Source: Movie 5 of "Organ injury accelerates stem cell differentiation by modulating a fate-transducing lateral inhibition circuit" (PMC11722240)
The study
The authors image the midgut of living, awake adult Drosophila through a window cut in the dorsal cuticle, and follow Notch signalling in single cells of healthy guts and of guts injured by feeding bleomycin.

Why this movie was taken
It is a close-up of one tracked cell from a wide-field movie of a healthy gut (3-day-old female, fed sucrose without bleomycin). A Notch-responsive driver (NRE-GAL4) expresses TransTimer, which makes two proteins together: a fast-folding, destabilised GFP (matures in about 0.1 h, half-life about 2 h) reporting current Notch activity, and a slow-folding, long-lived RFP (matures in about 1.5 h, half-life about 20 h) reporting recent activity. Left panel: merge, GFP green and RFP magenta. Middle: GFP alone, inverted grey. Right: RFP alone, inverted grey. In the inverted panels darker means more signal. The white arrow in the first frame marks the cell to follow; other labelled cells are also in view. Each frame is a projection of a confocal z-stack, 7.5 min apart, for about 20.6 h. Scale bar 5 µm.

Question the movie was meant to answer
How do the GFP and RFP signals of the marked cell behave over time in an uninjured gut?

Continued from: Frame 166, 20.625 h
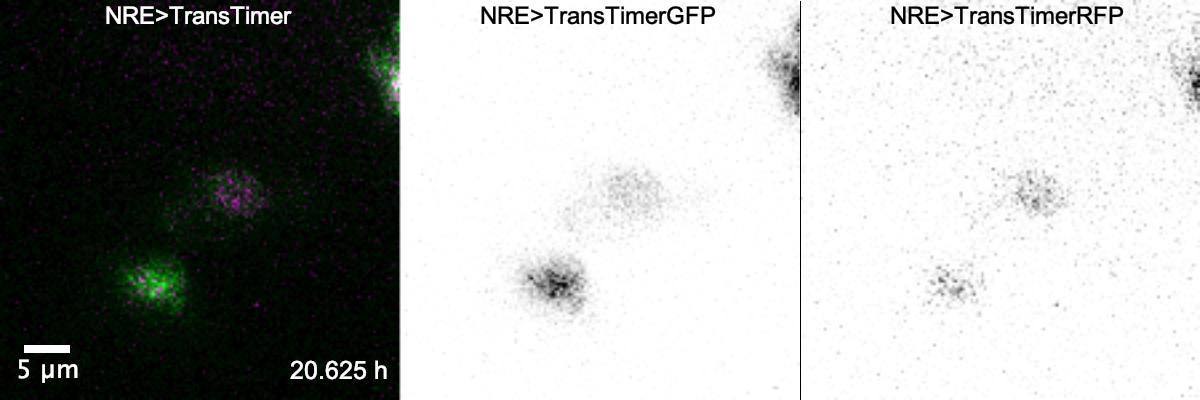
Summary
In the fly midgut, Delta on one cell activates Notch on its neighbour, and sustained Notch commits that neighbour as an enteroblast. TransTimer converts this into short-lived GFP, which follows Notch output with a lag, and long-lived RFP, which records it.

At 0 h the marked cell is GFP-rich with weaker RFP, consistent with recent onset. It lies end to end with a dimmer partner that also signals; both are first seen in profile, and the gut wall turns them toward the viewer by about 2 h. The marked cell's RFP becomes denser until about 4 h, partly because of that turning, and holds to about 8–9 h. Its whole-cell GFP is nearly level from 5 to 11 h, although the core pales from about 9 h as the cell spreads. From about 12 h GFP falls steadily, then levels at a faint value from 17.5 h. RFP falls too, to about a quarter of its plateau.

The partner moves the other way: its core GFP overtakes the marked cell's at about 4–5 h, and its RFP roughly doubles at 4 h and overtakes by 10–11 h. It fades at 16–19.5 h and partly returns by 20.25 h, mainly a change of position or depth. Doubled cell images last single frames and reflect movement; no division is seen.

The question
The movie answers this partly, and clearly in direction: both signals of the marked cell decline in this uninjured gut. Core GFP ends near an eighth of its level around 4 h and RFP near a quarter, so the cell passes from GFP-dominant (0 and 3.5 h), through a mixed state (8.4 h), to RFP-dominant (20.6 h). Notch output therefore probably declines gradually. It is not an early, abrupt shut-off: stopping synthesis at 0 h would leave about 0.1% of GFP by the end and about 5% by 8.4 h, although GAL4 is expected to prolong synthesis [PMC6660218]. The best evidence for lower output is at 13.6–15.9 h, when GFP falls faster than RFP. RFP falls faster than its 20 h half-life allows, and at 16–17.5 h the whole gut margin dims, so depth loss exaggerates the late fall. The end point, weak output or none, is unresolved. The partner's trend shows this is not every cell's behaviour.

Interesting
1. Two adjacent cells have Notch on but opposite trends. They could be siblings competing over Delta and Notch, or unrelated enteroblasts at different stages. The divergence is fairly sure, the relationship is not. Lineage marking with a Delta reporter, and ablation of one cell, would test this.

2. The cells' cores range from about 6 to 14.5 µm apart, while thin processes intermittently bridge or approach the gap. In earlier live imaging, newborn siblings with nuclei 6–15.5 µm apart could not be called touching or separate, and contact did not predict Notch activation [PMC6277200]. The processes could sustain or end signalling here, but tissue motion may cause much of the spacing change. Membrane markers plus a muscle or basement-membrane landmark would separate active from passive movement; blocking protrusions would test their effect on GFP.

3. The marked cell's labelled outline is broadest at about 11–12 h, before most of its GFP is lost, while its RFP-dense nucleus is not larger at the end. The spreading could reflect early enterocyte growth, diluting the reporters. I hold this weakly, since tilt or flattening could mimic it. A nuclear marker, volume-integrated intensity and an enterocyte reporter such as Pdm1 would test it.

